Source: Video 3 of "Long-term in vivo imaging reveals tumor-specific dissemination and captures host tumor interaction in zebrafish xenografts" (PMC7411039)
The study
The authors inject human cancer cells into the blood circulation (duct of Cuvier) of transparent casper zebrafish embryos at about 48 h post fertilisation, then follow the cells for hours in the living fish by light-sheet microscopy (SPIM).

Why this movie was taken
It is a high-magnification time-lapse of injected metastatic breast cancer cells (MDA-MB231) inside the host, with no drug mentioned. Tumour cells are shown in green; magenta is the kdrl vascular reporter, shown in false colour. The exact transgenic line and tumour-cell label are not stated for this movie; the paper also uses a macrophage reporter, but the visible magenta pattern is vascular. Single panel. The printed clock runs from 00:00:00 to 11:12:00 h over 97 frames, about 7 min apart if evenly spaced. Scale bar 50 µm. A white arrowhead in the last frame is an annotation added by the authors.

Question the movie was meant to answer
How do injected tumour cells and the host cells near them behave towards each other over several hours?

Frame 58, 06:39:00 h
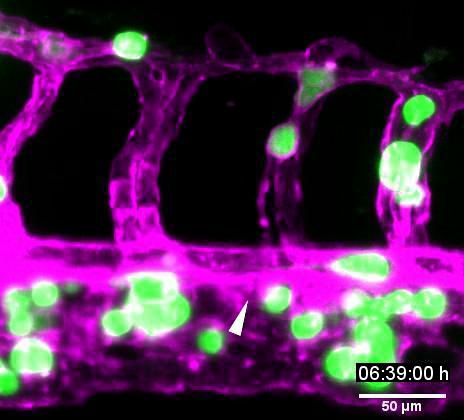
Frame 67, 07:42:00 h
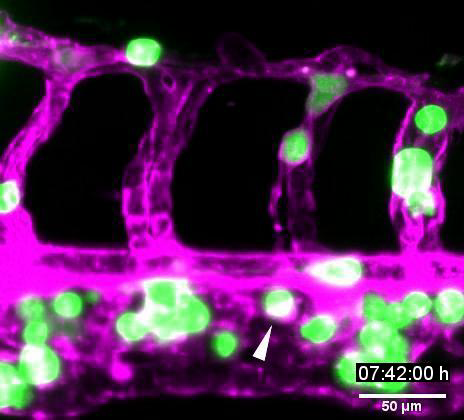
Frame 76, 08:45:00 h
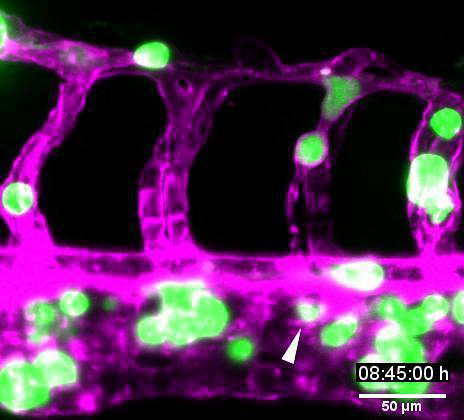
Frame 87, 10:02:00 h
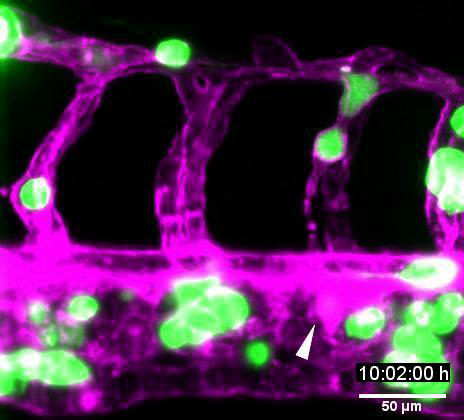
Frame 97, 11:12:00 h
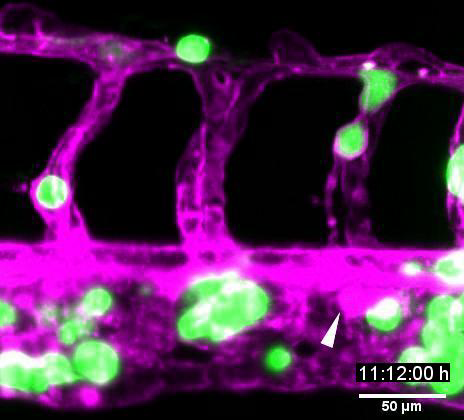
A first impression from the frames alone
A teardrop tumour cell steps upstream along a thread, then slips back. Seen: a cell that probably came out of the intersegmental stack sits in the artery with a thin thread ahead of its tip. Relative to the intersegmental mouth it advances in steps with pauses (about 07:00–07:21, and again to about 09:20). It then slips far back by 10:02 with a thin tail, and a separate bead remains by 10:37. The direction is upstream if flow is normal, inferred from venous displacement of the ventral pair. Inference: the cell may pull itself in on an adhesive membrane tether that stores load and then fails. Stepped upstream movement of a carcinoma cell in an artery would be unusual.

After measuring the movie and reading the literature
Cancer cell inches upstream, then slips back
In a living zebrafish's tail artery, one human breast cancer cell on a thin forward thread moved about 60 micrometres, apparently against the blood flow, over three and a half hours, and then slid back the same distance in about half an hour.

Blood flow was not measured and nothing was perturbed, so what follows is one cell in one fish, with its cause untested.

A human breast cancer cell leaves an intersegmental vessel of a zebrafish tail and is not washed away down the artery. It stays as a teardrop with a thin thread pointing the other way, and moves toward that thread for three and a half hours.

The observation holds. In coordinates fixed to the vessel wall, the tip moves 59 µm and the rear 67 µm to the left between 05:57 and 09:27. The advance is uneven: a creep, a 20 µm step in 21 minutes, a pause of over an hour, a one-frame back-step, and another 42 µm. From frame 62 the thread is brighter than background on its side only; before frame 59 it is barely measurable. In five of nine late frames its far end stays put while its length falls from 56 to about 22 µm; in the other four the trace broke. The cell then slips about 62 µm at its tip, in two jumps seen at 09:48 and 10:02, and the far end of the thread moves back with it. The thread gathers into a bead that still seems joined to the cell. Tissue movement is too small to explain this.

'Upstream' is inferred. Intersegmental vessels lean dorsally to the right, as in the paper's head-left images, so arterial blood should run left to right. The teardrop shape and rightward slip agree.

The best reading, at about even odds, is a cell that shortens an upstream-held thread and loses ground when the hold fails. A passive elastic thread under a falling flow is the main rival: the single-frame reversal fits it, and blurred, striped cells early in the movie suggest pulsatile swinging. The hold may be vessel wall or the neighbouring tumour cluster.

The paper's text and captions do not report it. They use this movie for a host cell enclosing a tumour cell and describe a trailing arm in cells descending intersegmental vessels. I viewed only Fig. 1 as an image. The nearest opened result is in rolling neutrophils, whose load-bearing tethers break with a downstream jump. What is left as new is the carcinoma cell, the living artery and the hours-long advance.

None of three other movies repeats it, though they test it poorly. The decisive test is local flow speed imaged together with thread length, with and without myosin inhibition.

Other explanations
1. Passive cell on an elastic thread whose position follows falling flow or partial blockage: about 30%. For: the one-frame reversal at 75-76; the striped look of artery cells at frames 2-9, which suggests pulsatile movement during the stack. Against: a multi-frame advance over hours, which would need a slowly falling drag; not excluded.
2. Flow stopped or reversed locally, so the move is not upstream: about 10%. Against: teardrop shape, rightward slip.
3. Two different cells, the second arriving in a 7-min gap at 84-87: about 5%. Against: one cell in each frame with similar shape and thread.
4. Drift, striping, smear or something else: about 5%. Against: thread on one side only, moves with the cell; drift measured and small.
Variant of the main reading and of rival 1: the far end is held by the left-hand tumour cluster and not the vessel wall. It ends next to the cluster apex in projection; depth cannot be read.

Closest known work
Nearest opened: PMC4928115 (neutrophil tethers and slings, opened at passages): tethers 2-30 µm bear load and each break makes a microjump downstream. Same: thread behaviour in the slip. Left as new: a carcinoma cell, a living artery, and an hours-long apparent upstream advance on a shortening thread.
PMC7411039 (source, opened): same cell line with a filopodia-like arm, but trailing in an ISV; no upstream arterial movement reported.
PMC10651737 (upstream migration review, opened at passages): upstream crawling of immune cells; cites work on flow guiding tumour cells in 3D, which I did not open. Differs: no long thread in the passages read.
PMC8222393 (tumour cell arrest and flow in zebrafish, opened at passages): arrest and endothelial wrapping; no upstream haul in those passages.
PMC8495265 (canine osteosarcoma extravasation, opened at passages): no tether or upstream movement in those passages.
PMC8230032 (review of neutrophil tethers, search opening only): thin tethers about 20 µm.

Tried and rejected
- Stage or tissue drift: removed by local template tracking; steps barely correlate with it (0.14). A first chained registration left 7-12 px residual in y and 2-6 px in x and was replaced.
- Automated thread tracing broke up in many frames; only the 5 frames with a stable far end are used for shortening, and earlier thread reach rests on images.
- Thread contrast in frames 52-58 is not clearly above the control side; right-side control values in frames 60-61 (33-35) are contaminated and not used.
- Automated detection picked a wrong object in frames 67-68; corrected in a check.
- Possible within-movie repeat: artery cells at frames 1-14 shift left then right before one enters the ISV, but several overlapping blurred cells make it unusable, so it is counted neither for nor against.
- Movie 2 leftward movers: in the venous plexus, rejected as repeats.

